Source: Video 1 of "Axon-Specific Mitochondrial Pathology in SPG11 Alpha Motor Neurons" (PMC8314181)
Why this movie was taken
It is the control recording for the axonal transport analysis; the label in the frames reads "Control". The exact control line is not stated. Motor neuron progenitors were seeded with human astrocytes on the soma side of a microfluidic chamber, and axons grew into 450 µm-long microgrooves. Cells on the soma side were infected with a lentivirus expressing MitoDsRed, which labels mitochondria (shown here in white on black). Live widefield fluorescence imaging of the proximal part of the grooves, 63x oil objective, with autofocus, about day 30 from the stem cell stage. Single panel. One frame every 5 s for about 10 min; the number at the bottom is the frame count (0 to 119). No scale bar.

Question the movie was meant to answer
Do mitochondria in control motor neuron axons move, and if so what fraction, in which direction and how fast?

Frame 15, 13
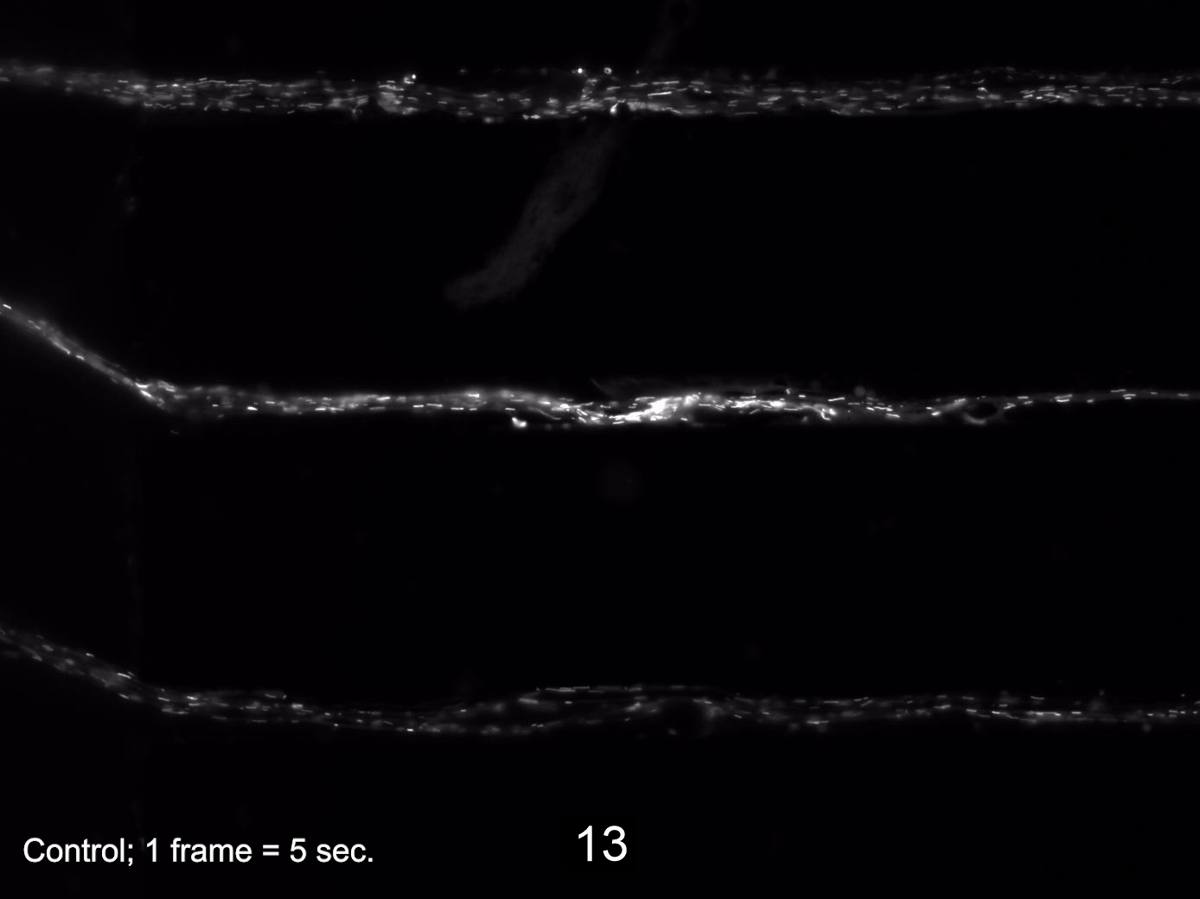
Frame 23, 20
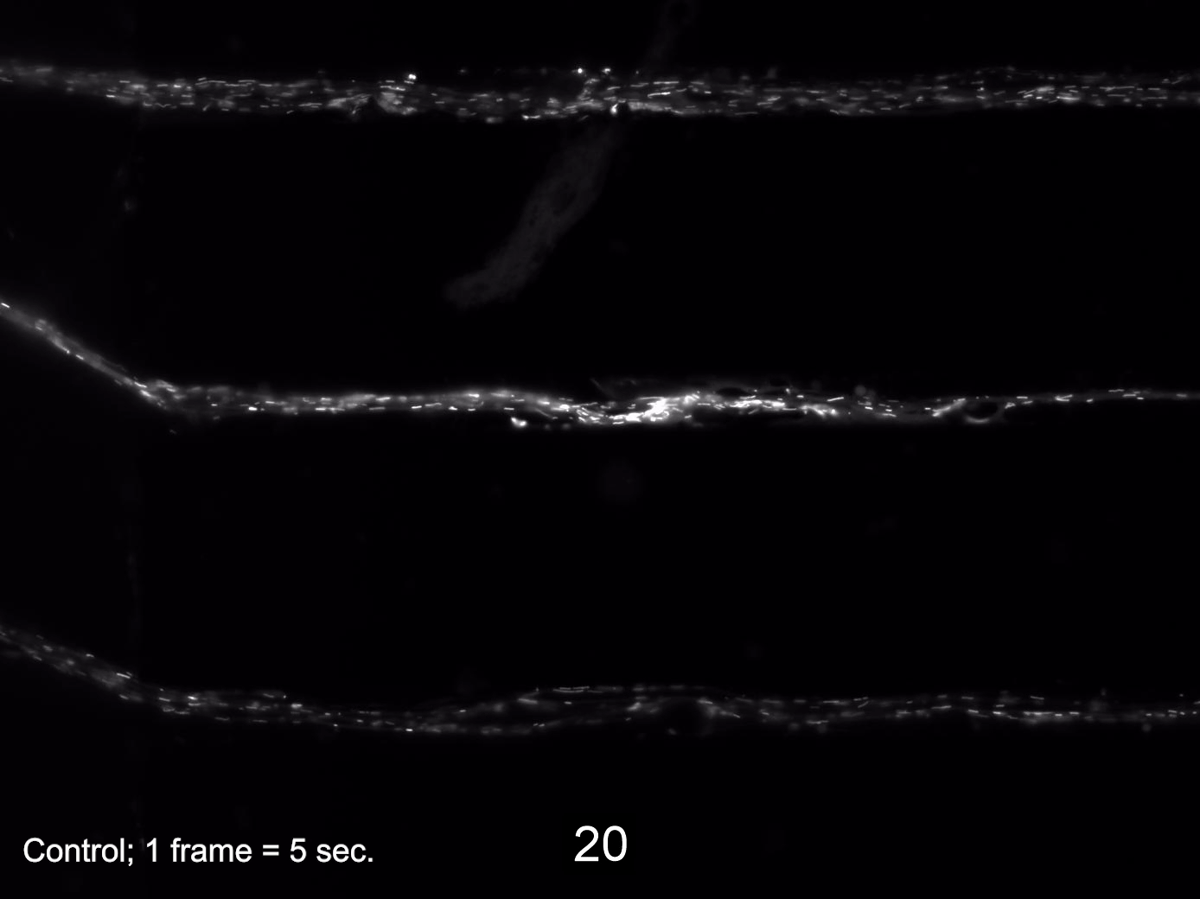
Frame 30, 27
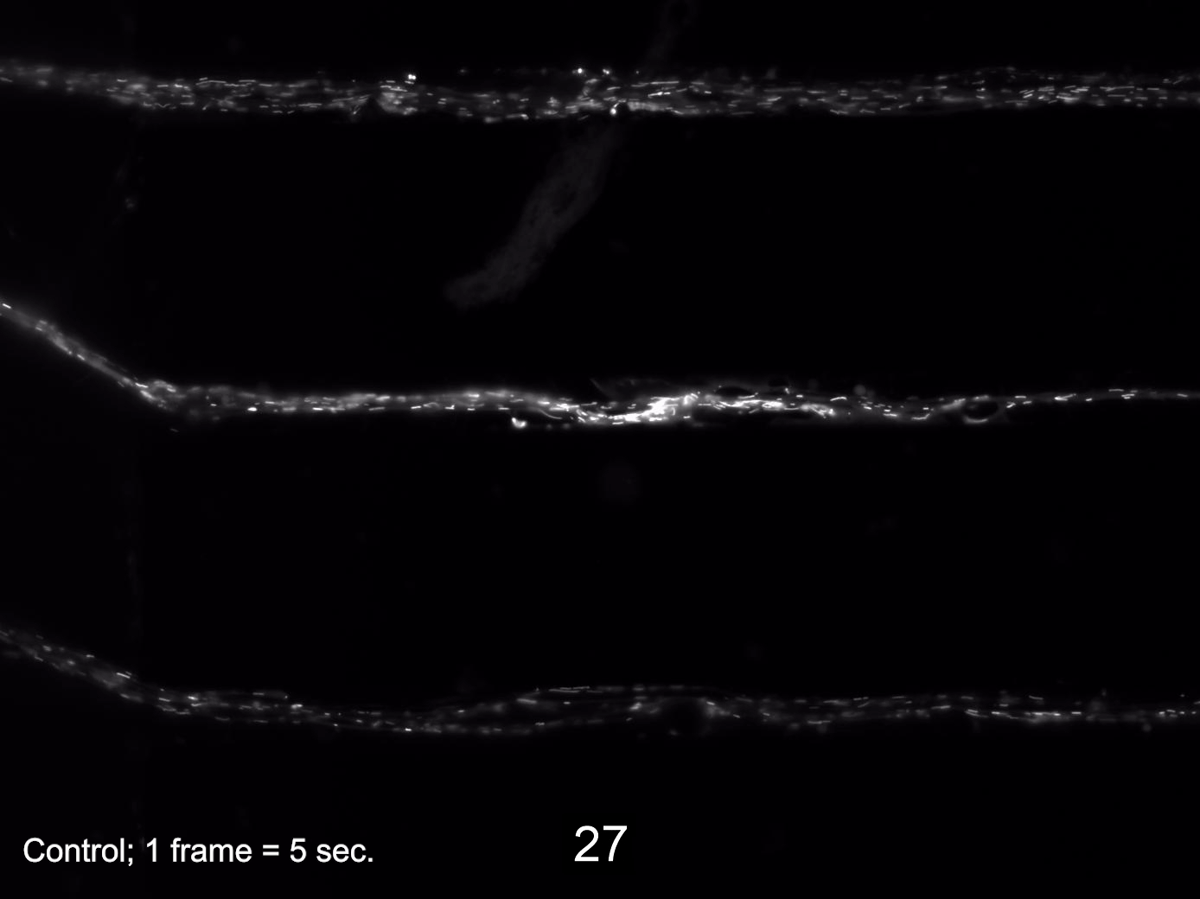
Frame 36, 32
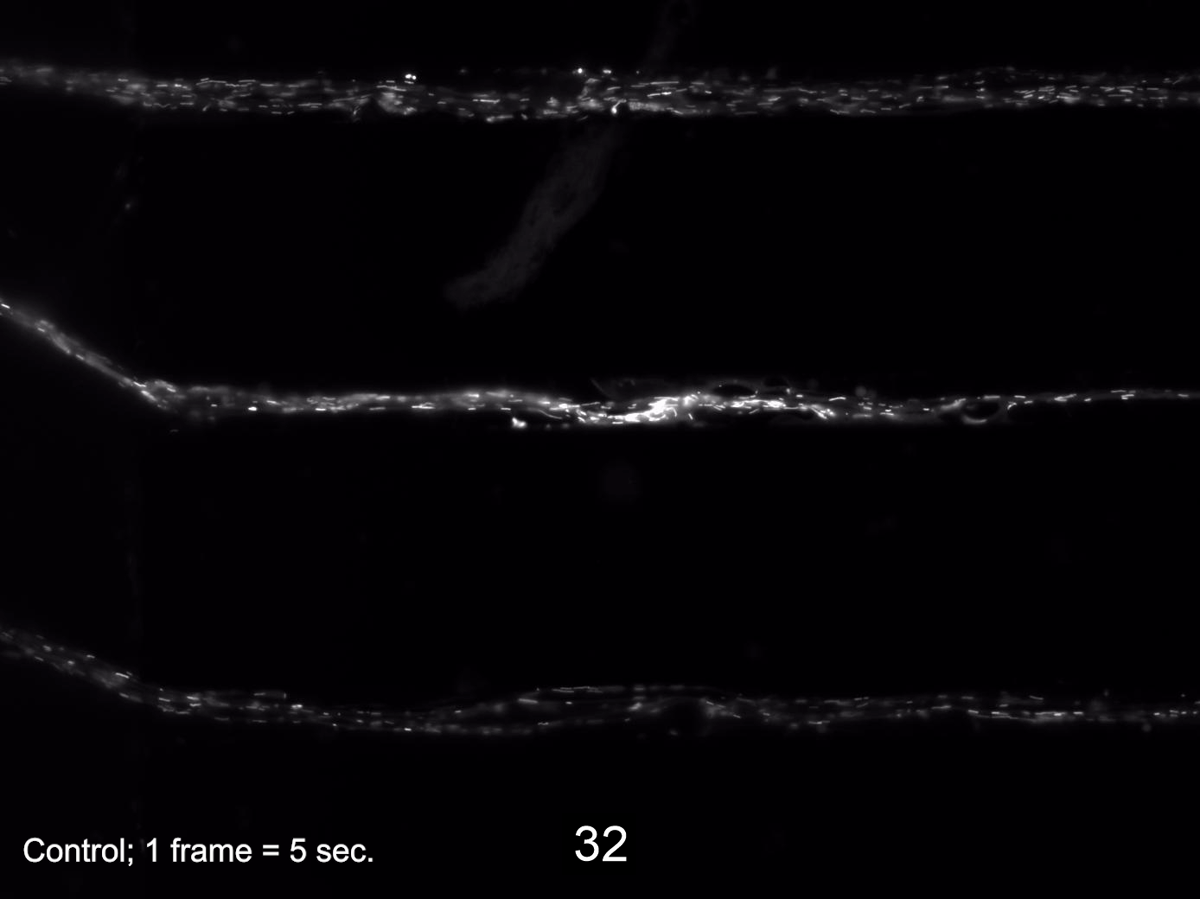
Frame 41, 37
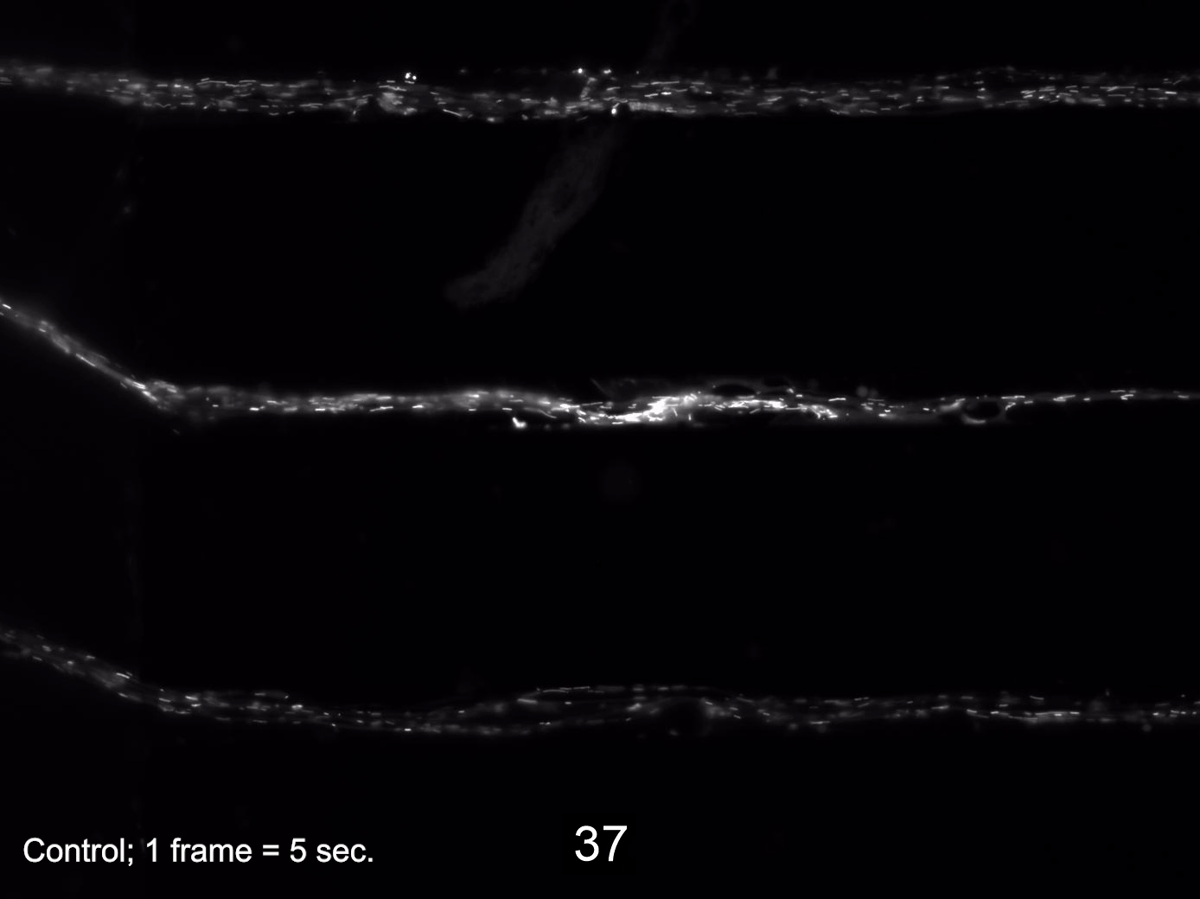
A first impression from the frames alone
An axon strand peels away from the middle bundle and the gap keeps lengthening. Seen: no clear dark slit at clock 0, a small one by about clock 16, and a long lens-shaped one by clock 80 to 119, bounded by a thin strand carrying sparse mitochondria. The two ends of the strand stay attached while the split grows away from the soma. Known: axon bundles in culture can zip and unzip as adhesion competes with tension. Inference: the axons are unzipping or being pulled apart during the recording. Kymograph analysis usually assumes fixed paths, so this would also create false slow mitochondrial movement in this stretch.

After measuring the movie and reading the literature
Gap opens beside an axon bundle, then stops
Beside one of three bundles in one control movie, a small existing slit widened over about five minutes into a gap roughly ten micrometres long and then stopped, either because a thin axon strand peeled away or because a thin cell sheet pulled back.

What is untested comes first: the movie labels mitochondria only, in one focal plane. It cannot show whether the arch beside the middle bundle is an axon or a cell edge, nor what force moved it.

What is seen is one event, in one of three bundles of one control movie. Two small dark slits lie above the bundle at the first frame. The left one widens from about 22 by 5 px to nearly 60 by 15 px. The bundle edge stays put while the arch shifts 8-9 px outward. An uncropped measurement shows both ends receding, slowing, and nearly stopping, the left by about clock 75 and the right by about 95, with the left end then creeping back. So the first reader was right that a gap opens, but wrong that none existed at first, that it grows only away from the soma, and that it keeps lengthening.

Whole-field drift and bleaching are small, and blurring the last frame does not recreate the first. Against this, sharpness falls in one box right of the gap, so local movement in depth is not excluded. Compression adds to the sudden steps.

Axons are known to zip and unzip at about 0.2-1 um/min and settle. If Figure 3G's 230 um is the field width, the mid-phase ends move at about 0.7 um/min, but the early phase is faster, about 1.4-2 um/min, partly from the gap deepening. Signal lost around the gap is outweighed by signal gained at its left corner. A strand merely shifting would not do that; a thin sheet drawing back would. The arch joins a flat dim sheet, and astrocytes were seeded. I put unzipping at 45% and a retracting sheet at 42%: not separable here. The distal half of this bundle also shifts toward the soma in 7 of 7 windows, unlike the other two control bundles and the SPG11 bundle, which hints at pulling or slack but is open to bias from moving mitochondria.

Harm to kymographs is unproven. The arch moves mostly sideways; one mitochondrion-like spot moves about 3.6 um along the groove, near the 3 um cutoff.

The SPG11 movie has no comparable gap, with only two paths to examine. All six figures were opened and none shows the event, nor do the passages read. At most it is one further case of a known behaviour, of low interest.

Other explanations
1. A hole widening in a thin lamella or retracting process of a flat cell, with material drawn to the left corner: about 42%. For: the call-27 signal transfer, the sheet, neighbouring holes, astrocytes seeded on the soma side. Against: cell identity unshown; mitochondria-like spots fit either.
2. The dense patch contracting and pulling bundle and sheet together: can underlie either reading. For: call-33 distal shift. Not separable here.
3. Focus or local z-movement of the arch: about 7%. For: sharpness loss in the right-hand box. Against: the displaced ridge is not reproduced by blur, and the bundle below stays sharp.
4. Slit filled by unlabelled axons: about 4%; not testable.
5. Drift, bleaching or compression as the whole cause: about 2%. Top and bottom bundle drift under ~1.4 px, mean brightness nearly flat. The distal middle bundle shows a larger shift, up to 4.2 px.

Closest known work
Nearest: PMC5478281 (opened in keyword passages). Mouse olfactory axons zipper and unzipper by adhesion versus tension, vertices ~1 um/min to equilibrium, new loops form. Same: gap with moving ends that settle, same order of speed. Differs: there axons are seen directly and tension is manipulated; here only mitochondria are labelled, n = 1, human motor axons in a groove.
PMC4699001 (opened): 30 spontaneous advancing zippers, 0.2-1 um/min, linear arrest or exponential. Here ends recede and the form could not be fitted.
PMC5084152 (opened in keyword passages): mitochondrial transport in microgroove bundles; no bundle splitting in the passages read.
PMC8843091 (not opened, listing): retrograde zippering of neurites in C. elegans.
Left as new: at most the setting, one possible case.

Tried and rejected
No slit at start: rejected. Growth only away from soma and continuing to the end: rejected. Jumps as biology: not accepted. Defocus as the main cause: blur fails, though one box loses sharpness. Withdrawn from my first version: plateau from a cropped measure, single ~0.5 um/min speed from contaminated end fits, and 55% for unzipping. First corner tracker jumped to the bundle; the repeat is reliable only to about f83. Linear and exponential fits failed because the thresholded component leaked early. Searches on glia in grooves and kymograph artefacts gave no closer listed result.

